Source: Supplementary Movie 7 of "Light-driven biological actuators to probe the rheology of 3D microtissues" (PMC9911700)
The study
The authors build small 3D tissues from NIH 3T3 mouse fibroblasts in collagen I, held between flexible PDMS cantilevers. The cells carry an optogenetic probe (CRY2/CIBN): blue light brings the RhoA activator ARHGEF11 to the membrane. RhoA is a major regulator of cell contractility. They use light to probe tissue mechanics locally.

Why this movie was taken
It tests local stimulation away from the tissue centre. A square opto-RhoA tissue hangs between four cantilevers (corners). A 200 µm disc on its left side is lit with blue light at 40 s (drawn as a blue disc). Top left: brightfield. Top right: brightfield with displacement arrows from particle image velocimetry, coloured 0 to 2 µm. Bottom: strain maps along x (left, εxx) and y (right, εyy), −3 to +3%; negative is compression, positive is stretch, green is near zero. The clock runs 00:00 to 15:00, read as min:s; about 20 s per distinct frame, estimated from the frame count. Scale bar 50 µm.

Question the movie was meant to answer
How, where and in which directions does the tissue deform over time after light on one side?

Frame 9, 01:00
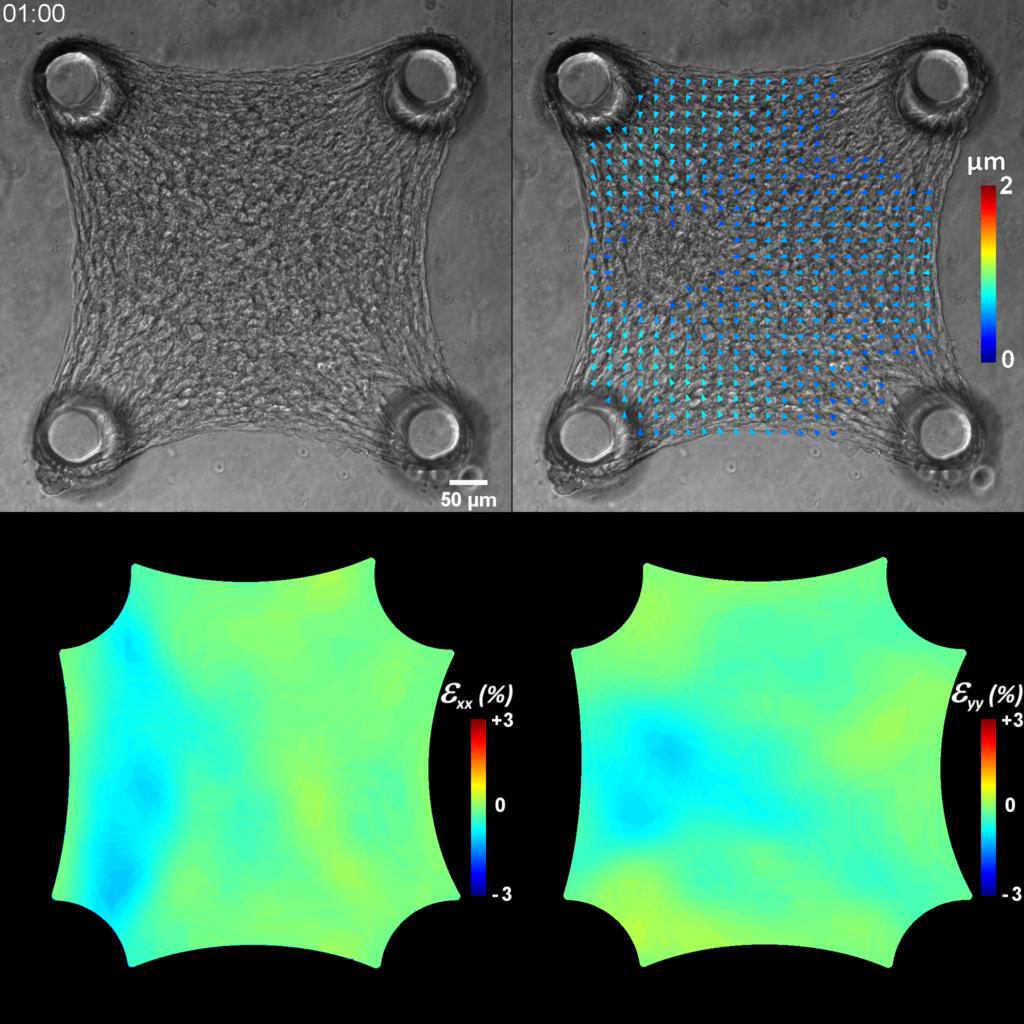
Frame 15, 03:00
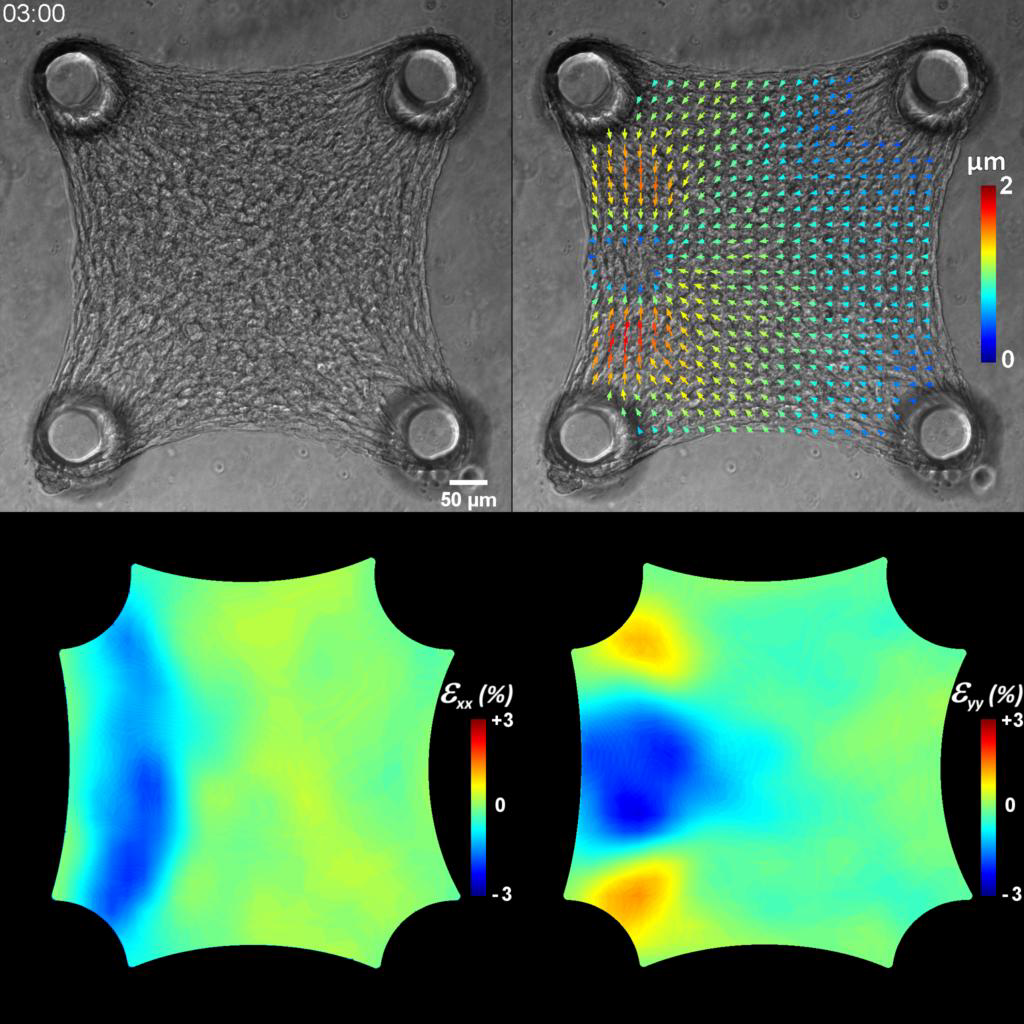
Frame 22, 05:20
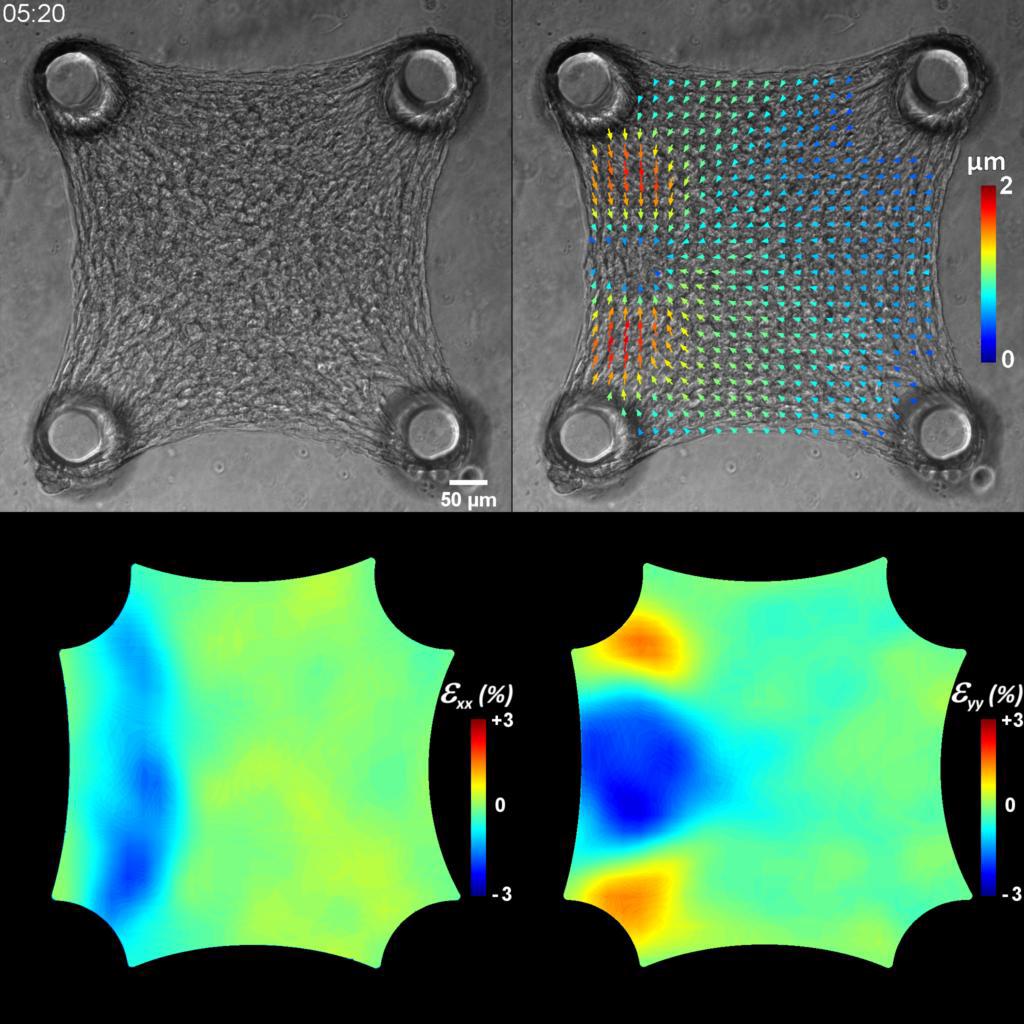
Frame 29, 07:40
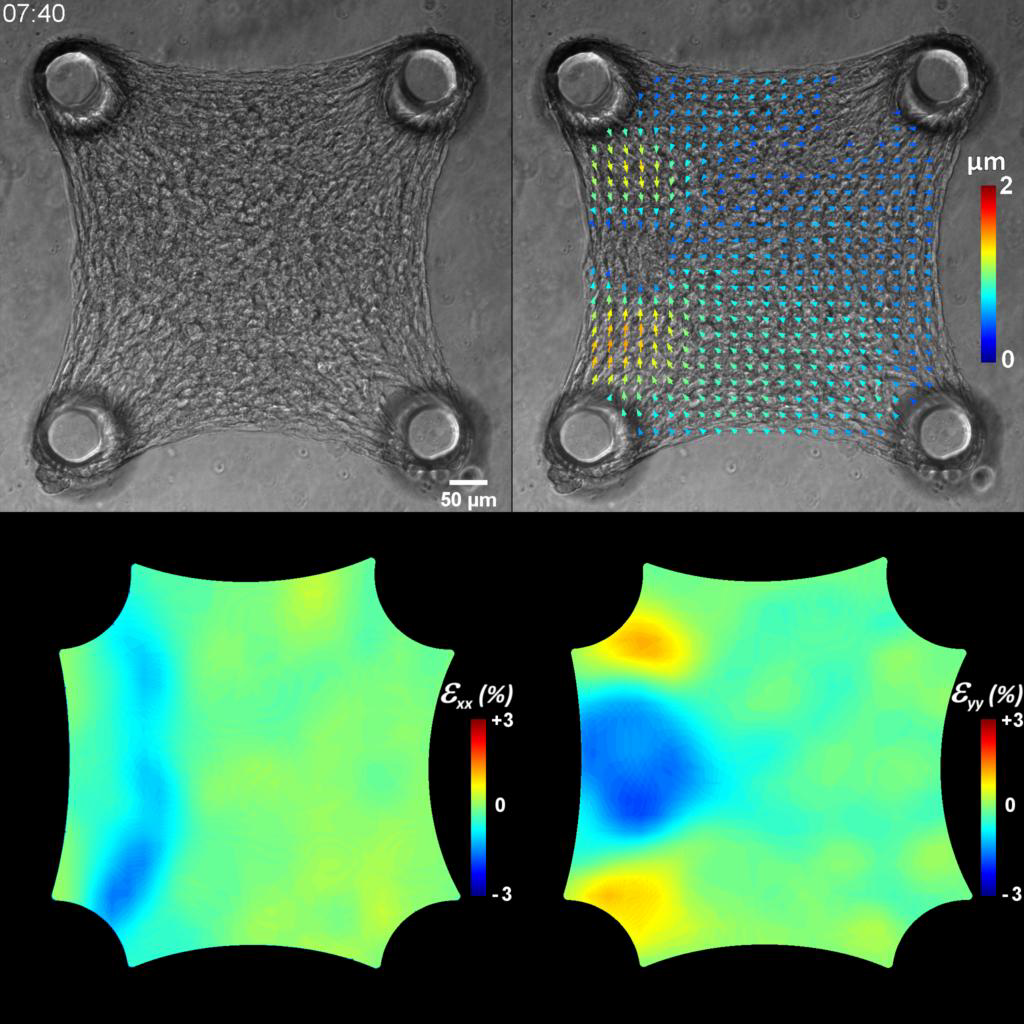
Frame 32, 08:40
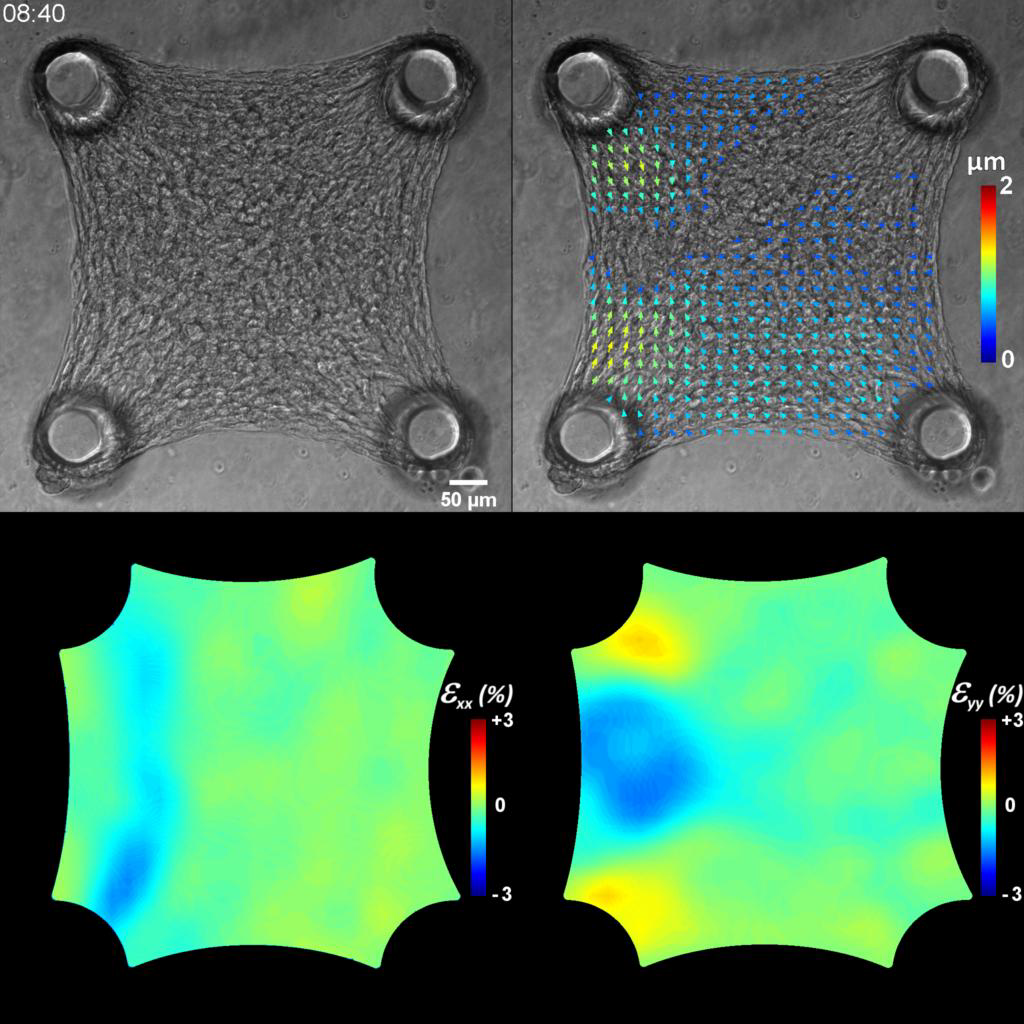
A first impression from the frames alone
The outermost lit margin shortens along its length but hardly across it. Seen: εyy compression reaches the free edge, whereas the deepest εxx compression lies in a band set slightly inside it. The notes estimate about 1.5% along y and 0.4% along x at the edge at 05:20. Known: a stained tissue of the same design has actin and collagen aligned along its sides. Inference: edge cells may turn isotropic RhoA activation into uniaxial contraction because their actomyosin is aligned. A free boundary and post-to-post anchoring could give a similar pattern.

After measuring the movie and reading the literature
Lit tissue margins shorten lengthwise more than across
When light makes the side of a small engineered tissue contract, its outer margin shortens more along the edge than across it: moderately in the square tissue of this movie, and almost only lengthwise in two strip-shaped tissues of the same paper, although the cause is untested.

First, what went against the claim. In this movie's square tissue the lit margin does shorten across its width: by a few minutes after light, masked tracking of the brightfield gives about 1.1±0.2% across and 1.9% along in the outer 57 µm. "Hardly across" is too strong for the single edge-lit square that exists. My own earlier view, that the pattern is mostly a computing artefact, also failed a test and is withdrawn.

The strain map does show what the reader saw: about 0.4% across and 1.5% along at the edge at 05:20, deepening inward to 1.2% across. The paper's average of 15 tissues shows the same pale rim. Part of it may be processing: correlation windows that straddle the edge can turn an isotropic contraction into this pattern. Yet at 01:00 map and tracking agree (-0.52 and -0.57±0.15%), and later they differ by only 1.5-2 standard errors. The outward decline is clear at 01:00-02:00 and unresolved at the peak.

The needed repeat is a lit free edge elsewhere. Two strip tissues provide six. In Movie 4 the outer 37 µm shortens about 3-4% lengthwise and 0 to +1% across, while deeper tissue shortens across by about 1.8%; the unlit half does not behave this way. In Movie 1 the outer 39 µm shortens 6-9% lengthwise and reads +0.4 to +3% across at 4 of 4 lit edges. The tracker recovered imposed transverse shortening, so a missed signal is unlikely. Margins that contract mainly lengthwise were therefore seen at 6 of 6 strip edges from 2 tissues, and in milder form in 1 square.

Why is untested. An isotropic model with a free edge predicts the opposite: more shortening across (AC +0.42 or +0.19, against -0.28 here). A margin with no transverse activity would widen by 0.6-0.8%, which resembles the strips but not the square after a few minutes; transverse activity at 0.3-0.5 of lengthwise brackets the square. This fits the reader's idea of direction-biased contraction in a graded form. But no orientation map exists for these tissues, strips are aligned throughout, the model lacks prestress and depth, and a rounded rim that thickens could look alike in projection.

The paper already reports the side's average anisotropy, links it to fibre alignment and leaves the cause open. For strips lit on one half it plots only lengthwise strain. What is left as new is the margin itself, on few tissues.

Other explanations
1. PIV border damping as the main cause in the square, about 25%. FOR: a PIV like the paper's (not PIVlab; no vector filling) turns a synthetic isotropic -1.5/-1.5% into -0.44/-1.16% at 0-26 px; Methods use 64 px windows and 3x3 differentiation. AGAINST: the paper's map is damped less than mine (real 05:20: map -0.56/-1.67, mine -0.16/-1.38), agrees with tracking at 01:00, and the pattern recurs without PIV in Movies 1 and 4.
2. Strictly uniaxial rim in the square, about 10%. A model with no x-directed active stress in the outer 35 µm gives rim εxx +0.6 to +0.8%; tracked -0.96±0.36 at 05:20. At 01:00 (-0.27±0.40) it is not excluded. Movies 1 and 4 do look like this.
3. Weaker x activity over the whole lit side: factors 0.5 and 0.3 give rim -1.7/-1.7 and -0.75/-1.6, bracketing the data; a graded margin gives -0.18/-1.83, close to the map. These fit but are not unique.
4. Isotropic contraction plus free edge and anchoring, about 5%: AC +0.42 (stiff posts) or +0.19 (soft), against -0.28 here; centre disc correctly 0.0. Linear, 2D, no prestress.
5. Thickening or tilt of the rounded 3D rim, seen in projection, about 15% as the main cause of the strip result: cannot be tested in brightfield.

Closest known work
PMC9911700 (source, opened) is nearest: same tissues, side anisotropy, alignment link and average maps. Left as new: the margin treated separately from the lit-area mean, by masked tracking, and the near-absent transverse shortening at lit strip edges (2 tissues).
PMC10511242 (opened): optogenetic RhoA in cell doublets and small tissues, where response depends on mechano-structural polarisation; 2D, no margin strain.
PMC10541346 (opened): image correlation is unreliable near a free boundary; same measurement hazard, hydrogel fracture.
PMC9989885: search result only. Bose et al. (reference 26) not found in PMC, not read.

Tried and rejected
My first draft called the finding an artefact; Movies 1 and 4 and the matched-band comparison went against that, so it was withdrawn. Coarse tracking under-read the rim (-1.12 for an imposed -1.5). Overlapping-row bootstraps were replaced by block bootstraps. Window, smoothing, 6 px inset and second-reference variants changed the square result little (output truncated). First Movie 4 tracking ran through the blue overlay and failed; rerun in a check. Movie 4's pre-light rim already read -0.26±0.06 (top) and +0.51±0.11 (bottom) with reference frame 1, so its zero is uncertain by about 0.5%; with reference frame 3 the pre-light bottom rim is -0.25 and the result stays +0.4±0.6, top +0.8±0.4. In Movie 4's thinnest rim band (1-20 µm) one variant gave -1.0±0.6 at the top. Movie 1's outlines were found automatically and its synthetic recovery in the thinnest bottom-edge band was poor (-1.3 to -1.45 for -2). A sixfold stiffer rim lowers rim εyy, against observation. Checks failed.

